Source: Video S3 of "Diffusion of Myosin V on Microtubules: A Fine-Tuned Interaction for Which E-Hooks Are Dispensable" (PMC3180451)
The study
Myosin V is a motor that walks on actin but had also been reported to interact with microtubules. The authors use purified proteins and single-molecule TIRF microscopy to test what part electric charge plays, altering the motor's surface loop 2 (normally net charge +5) or removing the negatively charged tails (E-hooks) of tubulin.

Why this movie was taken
It shows the Minus13 mutant, a truncated, dimeric chicken myosin Va in which all loop 2 lysines and arginines are replaced by glutamic or aspartic acid (net charge -13). Single motors carry a Cy3-labelled antibody and are the bright particles; surface-attached porcine-brain microtubules, labelled with Atto488, are the dim filaments. Excitation is at 532 nm, in 25 mM KCl; the listed assay buffer contains no ATP. Colours are false. Single panel, 272 frames recorded at 5 per second (0.2 s apart, about 54 s), displayed at three-fold speed. Scale bar 2 µm.

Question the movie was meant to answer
How does a myosin V with a strongly negative loop 2 behave at a microtubule: does it bind, and if so, does its position change over time, and how?

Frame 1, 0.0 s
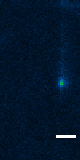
The system is a single myosin Va dimer meeting a microtubule. Myosin Va normally walks along actin, its two heads alternating in ATP-driven steps of about 36 nm, and its positive loop 2 helps hold each head near actin's acidic surface. In earlier work, the wild-type motor also diffused along microtubules, probably because loop 2 is attracted to tubulin's flexible, negatively charged E-hooks. Minus13 reverses that charge, so its loop should be repelled by the E-hooks; any binding must rely on other contacts, perhaps between the acidic loop and positive patches on tubulin. Low salt screens charges only weakly, favouring such contacts. With no ATP listed and no actin track, powered stepping is not expected, so movement would most likely be thermal.

At the start, one Cy3-labelled motor sits on the line of a faint microtubule, and no other comparably bright motor is in view. Its compact spot suggests that it is already held near the surface, since a freely diffusing motor would wander microns within a 0.2 s frame and blur out. One frame cannot separate microtubule binding from chance sticking to the glass, or fixed from mobile attachment; following its position along and across the filament will.

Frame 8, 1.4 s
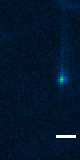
The Minus13 motor is already behaving as though bound to the microtubule but free to slide. It shifts about 0.3 µm along the filament in the first 0.2 s, drifts back almost to its starting point by 0.8 s, then returns the same way, ending about 0.3 µm from where it began. Across the filament it stays in line throughout. This argues against the chance sticking to glass left open earlier: a motor fixed to the surface would not shift, and one wobbling on a flexible tether should stray sideways too.

The reversals fit thermal diffusion along the lattice better than powered one-way stepping. Probably many weak charge contacts break and re-form, letting the heads shift between neighbouring tubulins without letting go. Repulsion of the acidic loop by the E-hooks therefore does not prevent an association lasting at least 1.4 s. The excursions span only a pixel or two, so a longer track is needed to establish diffusion.

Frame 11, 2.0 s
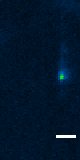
The Minus13 motor keeps sliding back and forth along the microtubule without letting go. It first moves about 0.2 µm away from the longer visible stretch of filament, then turns and covers nearly 0.5 µm toward it by 2.0 s, for a net shift of about 0.3 µm. It does not measurably leave the filament's line, so the lattice still guides it.

Each 0.2 s displacement spans roughly 25-30 tubulin dimers, so the motor probably makes many small thermal hops between frames. Walking would need about six 36 nm steps in that time, faster than myosin Va's usual 10-15 per second on actin, and would not explain the reversal. Two successive moves the same way are expected by chance in a random walk.

Treated as diffusion, these three displacements give only a crude coefficient of about 0.1 µm²/s, similar to values reported for wild-type myosin Va on microtubules. A positive loop 2 therefore seems unnecessary for sliding, although one motor cannot show how loop charge affects binding strength.

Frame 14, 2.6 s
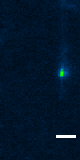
The Minus13 motor stays on the microtubule and slides unevenly. It moves almost 0.3 µm toward the longer visible stretch of filament by 2.2 s, barely shifts by 2.4 s, then creeps about 0.1 µm further the same way. It shows no measurable sideways drift, and faint filament now shows on both sides, so the motor is probably sliding within the lattice rather than held at a microtubule end.

The drift since 1.6 s is mostly one way, but its speed is erratic. A random walk gives both large and near-zero displacements, because many forward and backward hops can cancel within 0.2 s. The near-stop could also be a brief tighter grip by one or both heads, but a single interval with a sub-pixel change cannot show that. These steps again give roughly 0.1 µm²/s, so diffusion remains the simplest reading; a later reversal would strengthen it against a sustained bias, such as slow buffer flow along the filament.

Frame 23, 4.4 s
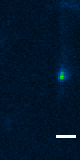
The Minus13 motor reverses, as a random walk would, but it now moves much less freely along the microtubule. It creeps about 0.3 µm away from the longer visible stretch of filament, advancing roughly 0.1 µm or less between most observations, with no clear sideways shift. The reversal weakens steady buffer flow as the cause of the earlier drift.

Treated as diffusion, these small displacements give about 0.01 µm²/s, roughly tenfold below the earlier estimates. Localisation scatter of about 0.02 µm would by itself mimic only about 0.002 µm²/s, so this slow creep is real movement. Continued diffusion at 0.1 µm²/s would typically carry the motor about 0.6 µm in 1.8 s and rarely give so many small shifts in a row. One mobility value may therefore not describe the whole track. Perhaps more contacts are engaged at once, or both heads grip tubulin; a local lattice irregularity could also slow it. The average speed alone would not exclude stepping, but without listed ATP or actin, hindered diffusion remains likelier.

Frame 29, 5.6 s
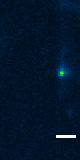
The Minus13 motor turns round, nearly stalls on the microtubule, then gets moving again. It shifts about 0.1 µm back toward the longer visible stretch of filament by 4.6 s, edges only about 0.06 µm farther that way by 5.4 s, then slides about 0.15 µm in one interval in the same direction, still in line with the filament.

This strengthens the suggestion that mobility varies along the track. At 0.1 µm²/s the motor would typically shift 0.2 µm per interval, so four successive shifts of 0.04 µm or less would be unlikely. The renewed movement shows that the hold is reversible, and the turn against the preceding creep again fits thermal sliding.

Probably the motor settled into a deeper set of contacts, perhaps with both heads engaged or the acidic loop on a positive tubulin patch, until thermal motion broke enough of them. A brief snag of the motor or its antibody on the nearby glass could look the same. Repeated pauses at one place would favour a local obstacle or a favoured site on the lattice.

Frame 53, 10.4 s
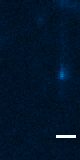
The Minus13 motor stays bound for another 4.8 s and alternates between brief tight holds and short jumps along the microtubule. It stays at one place to within about 0.02 µm from 5.6 to 7.4 s, moves about 0.16 µm toward the longer visible stretch of filament by 7.8 s and holds there to 8.2 s. It then jumps back, and from 8.4 to 9.0 s and again from 9.8 to 10.2 s it sits within about 0.02 µm of its first stopping place. By 10.4 s it has slipped roughly 0.2 µm past it, away from the longer stretch and still in line.

Returning so exactly to one place is more than a generally slowed walk would predict. Probably a few sites hold the motor better than the lattice around them, such as a lattice irregularity, or a spot where the glass also touches the motor; both heads gripping tubulin could add to it. The two stopping places lie only about one camera pixel apart, so finer imaging would have to confirm them. Averaged over holds and jumps, the track gives about 0.01 µm²/s.

The motor dims steadily through this interval while it stays in nearly the same place, probably because some Cy3 dyes bleach; smearing by movement adds to it at 10.4 s. Its persisting signal on the filament argues against detachment.

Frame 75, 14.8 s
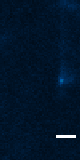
The Minus13 motor returns to a favoured place, holds tightly, then slides a long way along the microtubule. It moves about 0.35 µm toward the longer visible stretch of filament by 11.2 s and stays within about 0.02 µm until 12.6 s, at the same spot, to about 0.01 µm, as its hold near 8 s. It then turns, covering about 0.5 µm by 13.4 s and 0.4 µm more by 14.2 s, slips back more than 0.2 µm by 14.6 s, and recovers that ground by 14.8 s, still in line.

The repeat visit strengthens the idea that particular sites hold the motor, whether through tubulin contacts or a local obstacle. Averaged over hold and slide, the track gives about 0.035-0.05 µm²/s, between the earlier fast and slow estimates, so the slow state is not permanent. Probably the number of charge contacts with tubulin fluctuates, or one head lets go while the other holds. The net run away from the hold averages about 0.4 µm/s, a normal myosin Va speed on actin, but the backward slip, and the missing actin and ATP, favour diffusion.

The motor brightens briefly at 10.8 s, so bleaching alone did not cause the 10.4 s dimming; its signal is smeared along the filament while it slides.

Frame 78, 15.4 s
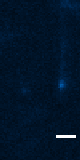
The Minus13 motor holds briefly, then slides on along the microtubule. It stays put to within localisation error until 15.0 s, shifts about 0.1 µm by 15.2 s and roughly 0.3 µm more by 15.4 s, away from the longer visible stretch of filament and in line with it.

This brings the net run since 12.6 s to about 1.35 µm in 2.8 s. Diffusion at 0.1 µm²/s would typically give about 0.75 µm, so such a run is plausible by chance, and its stop-and-go pace, with a backward slip on the way, does not suggest steady transport.

The motor's signal is more compact while it holds, but stretched along the filament once it moves, so motion during exposure probably explains part of the earlier dimming.

A second, fainter particle appears abruptly at 15.0 s, almost 4 µm from the filament, and stays in place, perhaps a labelled motor or loose antibody that has stuck to the glass. It does not share the slide, which argues against stage drift.

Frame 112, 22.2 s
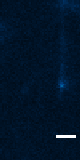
The Minus13 motor stops its long run and settles into the longest hold so far. From 15.4 to 22.2 s it stays within a scatter of about 0.02 µm, no more than measurement error, and in line with the microtubule. Diffusion at 0.1 µm²/s would carry it more than 1 µm in that time; these positions allow at most about 0.0001 µm²/s, so the motor is immobile rather than sliding slowly.

The hold lies 1 µm or more from the earlier ones, so a single fixed obstacle cannot explain them all. Probably the motor has found an unusually stable set of tubulin contacts, perhaps with both heads engaged. It could also be caught on nearby glass or at a lattice defect; only renewed sliding would show that the hold is reversible. It is not at the microtubule's end: averaged over the hold, faint lattice signal continues for about 1.5 µm beyond the motor before it stops.

The off-filament particle also stays put while fading by about a quarter, consistent with bleaching of something stuck to glass.

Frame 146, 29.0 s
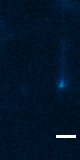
The Minus13 motor remains locked in place, so this hold now lasts about 13.6 s, far longer than any earlier pause. From 22.2 to 29.0 s its position still scatters by only about 0.02 µm, the width of two or three tubulin dimers and no more than measurement error, with no trend along or across the microtubule. Diffusion at 0.1 µm²/s would typically carry it about 1.6 µm in 13.6 s, and even 0.005 µm²/s would give nearly 0.4 µm. The motor is therefore almost immobile, not just sliding slowly.

A rare, tight set of tubulin contacts could do this, but such a long stop makes a snag on the glass or a lattice defect more plausible than before. The averaged lattice signal still runs well past the motor, so it is not stopped by the filament's end.

The motor's signal rises and falls without being lost, so it has not detached. The off-filament particle keeps a nearly steady weak signal, so both particles stay on the surface and neither reports any stage drift.

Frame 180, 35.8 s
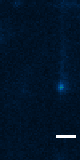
The Minus13 motor works loose from its longest hold. It stays at the same spot to within about 0.02 µm until 34.0 s, so the hold lasts almost 19 s. It then edges forward by less than 0.1 µm, jumps nearly 0.2 µm along the microtubule between 34.6 and 34.8 s, and stays near the new place to 35.8 s, about 0.25 µm farther from the longer visible stretch of filament and without clear sideways shift. The faint off-filament particle shows no matching movement, which argues against stage drift.

The jump is many times the localisation scatter and the new position lasts at least 1 s, so the long hold was reversible. Probably thermal motion broke enough tubulin contacts for a short slide before others formed. A glass snag that came free remains possible. One short slide does not yet show a return to fast diffusion.

The motor's signal flickers, with brief dips near 32 s, while it is held, and near 34.8 s, as it lets go, and brighter moments between and after. Permanent bleaching explains neither dip; Cy3 blinking or a change in height above the glass could.

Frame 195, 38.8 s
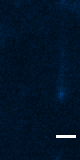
The Minus13 motor breaks out of its long hold and regains fast sliding. It first creeps about 0.3 µm away from the longer visible stretch of filament by 37.6 s, with a brief blurred reversal at 36.0 s. It pauses, and by 38.4 s it is back near where it began. It then shifts roughly 0.7 µm in 0.4 s, away from the longer stretch and in line with the filament.

The 19 s hold was therefore only a stop on a lattice that continues beyond it, whether it came from tubulin contacts or a glass snag. Walking would need about 50 steps per second, several times myosin Va's usual rate. Diffusion at 0.1 µm²/s would typically give 0.3 µm, so this is an unusually large excursion. Probably few contacts hold the motor briefly, though a short release and rebinding between observations is possible.

The signal is dim and stretched along the filament at 38.4-38.8 s, consistent with sliding during exposure, though blinking or a change in focus could contribute.

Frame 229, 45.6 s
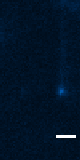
The Minus13 motor slides fast and runs up against the end of the microtubule. It moves back and forth over less than 0.8 µm, with single shifts as large as 0.5 µm in 0.2 s (41.6-41.8 s). Near 39.0, 40.0, 41.8 and 45.0 s it approaches within about 0.2-0.5 µm of the place where the lattice signal stops, and each time it turns back toward the longer visible stretch of filament.

From one interval to the next it is as mobile as early on, at about 0.08 µm²/s. Yet its spread stops growing after about 0.6 s; an unconfined walk at this mobility would typically cover about 1.5 µm in the same 6.8 s. Probably the filament's end reflects the motor: stepping off would mean losing its contacts, so it usually slides back. That it does so repeatedly without being lost shows how weakly held, mobile contacts can still keep a motor attached.

The motor is dim near the end and brighter when it moves back, as at 40.6 and 43.4 s, so permanent bleaching is not the cause. Perhaps the free end stands slightly off the glass, where the excitation is weaker; smearing by motion also contributes.

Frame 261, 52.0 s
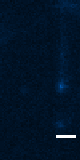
The Minus13 motor keeps rebounding from the end of the microtubule, then makes its longest return inward. From 45.6 to 51.2 s it slides back and forth by up to about 0.4 µm between observations. It comes within about 0.2-0.4 µm of the end near 47.0, 48.2 and 49.2 s and again from 50.2 to 51.4 s, without measurably passing its earlier farthest point. It then runs almost 1 µm toward the longer visible stretch of filament from 51.2 to 52.0 s, staying in line.

Its mobility is about 0.09 µm²/s, as in the early free sliding, so confinement by the end rather than a tighter grip explains why it stayed in so short a stretch for more than 12 s. Probably few tubulin contacts hold it at once. The final run is more than twice the distance typical of 0.1 µm²/s in 0.8 s, so a brief release and rebinding cannot be excluded.

The motor is dimmest near the end and brightens as it moves inward. A second, fainter particle appears abruptly at 50.6 s and stays in place. It lies roughly on the filament's projected line but about 2.5 µm beyond the visible end, so it has probably stuck to the glass rather than landed on this microtubule.

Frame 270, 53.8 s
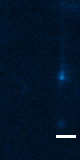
The Minus13 motor keeps sliding along the microtubule, away from the end that had confined it, and is still attached after nearly 54 s. It moves about 0.4 µm toward the longer visible stretch of filament by 52.2 s, then slips back about 0.5 µm by 53.0 s and wavers there until 53.4 s. It then moves about 0.35 µm toward that stretch by 53.6 s and roughly 0.75 µm more by 53.8 s, still in line.

These displacements give about 0.12 µm²/s without the last and nearly 0.3 with it, at least as mobile as the motor has been. Walking the final stretch would need about 100 steps per second, so thermal sliding, or possibly a brief release and rebinding, fits better. The motor also grows brighter as it leaves the end, which fits a position effect rather than bleaching.

The newer particle beyond the filament's end does not move, as expected of something stuck to glass.

Overall, a strongly negative loop 2 still permits long, mobile attachment. Probably shifting charge contacts elsewhere on the motor, or between the loop and positive tubulin patches, hold it; one track cannot say which.

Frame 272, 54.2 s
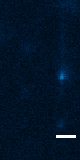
The Minus13 motor pauses on the microtubule as the movie ends, still bound after about 54 s. From 53.8 to 54.2 s it shifts by only about 0.03 µm per interval, close to localisation error, and stays in line with the filament. Its last large displacement therefore left it held at a new position on the lattice, whether it slid there or briefly let go and rebound.

Diffusion at 0.1 µm²/s would typically give 0.2 µm per interval and would produce two shifts this small only about one time in sixty. A tighter grip is therefore likely, though two intervals cannot show how long it lasts. The motor is again about as bright as when it held near this stretch at 11-12 s, so little dye was lost since then and its dimness near the filament's end came mainly from its position.

The track thus ends as it ran, with slides in both directions broken by holds. That fits a motor whose weak contacts with tubulin probably keep re-forming despite the negative loop 2.

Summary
Minus13, a dimeric myosin Va with a strongly acidic loop 2, stays associated with a microtubule for all 54 s and slides along it in both directions. Powered stepping is unlikely, since the motor reverses and neither ATP nor actin is listed. Probably thermal motion moves it as weak charge contacts with tubulin break and re-form.

The motor slides freely at first (0-2.6 s, roughly 0.1 µm²/s), then creeps and stalls until about 10 s, pausing repeatedly at two places about 0.16 µm apart. It holds again at one of them from 11.0 to 12.6 s and runs about 1.35 µm away by 15.4 s. It then stays fixed to within about 0.02 µm for almost 19 s, works loose at 34-35 s and shifts about 0.7 µm between 38.4 and 38.8 s. Until about 51 s it slides fast but stays in a 0.8 µm stretch next to the microtubule's end, turning back from it several times. It then runs about 1.35 µm inward from 51.2 to 52.2 s and makes further large shifts. It covers about 2.6 µm of microtubule overall and ends about 0.6 µm from its start, still bound.

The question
Yes, this Minus13 motor binds, and its position changes by irregular back-and-forth movement along the filament, with little sideways shift. The frames at 0.0, 4.4, 15.4, 38.8 and 54.2 s show it at different places on one line; the reversals within 0-2.0 s, at 39-51 s and at 52-54 s argue against directed transport. One-dimensional diffusion broken by holds, and limited by the filament's end, fits best, so a positive loop 2 is not required for either binding or sliding.

The movie answers clearly for this one motor, but only partly for the mutant. In the study's wild-type movie at the same salt, one motor also slides both ways, at about 0.06 µm²/s, close to this motor outside its long hold. One track of each cannot compare affinity, and neither landing, final release nor contact site is shown here, so affinity and mechanism stay open.

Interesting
1. The motor's mobility varies, from fixed (15.4-34.0 s) to roughly 0.1 µm²/s, and it returns to the same stopping places to within about 0.02 µm. In the wild-type movie at the same salt, no stay within 0.15 µm exceeds about 2 s. It may switch between loose and tight tubulin contacts, perhaps with one or both heads, or meet lattice defects or glass snags. I am confident of the variation, less so of favoured sites, and not of the cause. Compare many tracks of monomers and dimers, and see whether different motors stop at the same sites.

2. The motor reaches the microtubule's end region many times (39-51 s) and turns back without being lost. The end probably reflects it, because sliding off would cost it its contacts. Confidence is fairly high: an unconfined walk this mobile would rarely stay in so short a stretch. Count how often other motors turn back, wait or fall off at ends of known polarity.

3. The motor is about 40% dimmer near the end than during its long hold, and brightens again on leaving (52-54 s), so bleaching is not the cause. The free end may stand slightly off the glass, in weaker evanescent light; motion blur contributes. Confidence is moderate for the pattern, low for the cause. Image the filament's height, or compare a fully attached microtubule end.

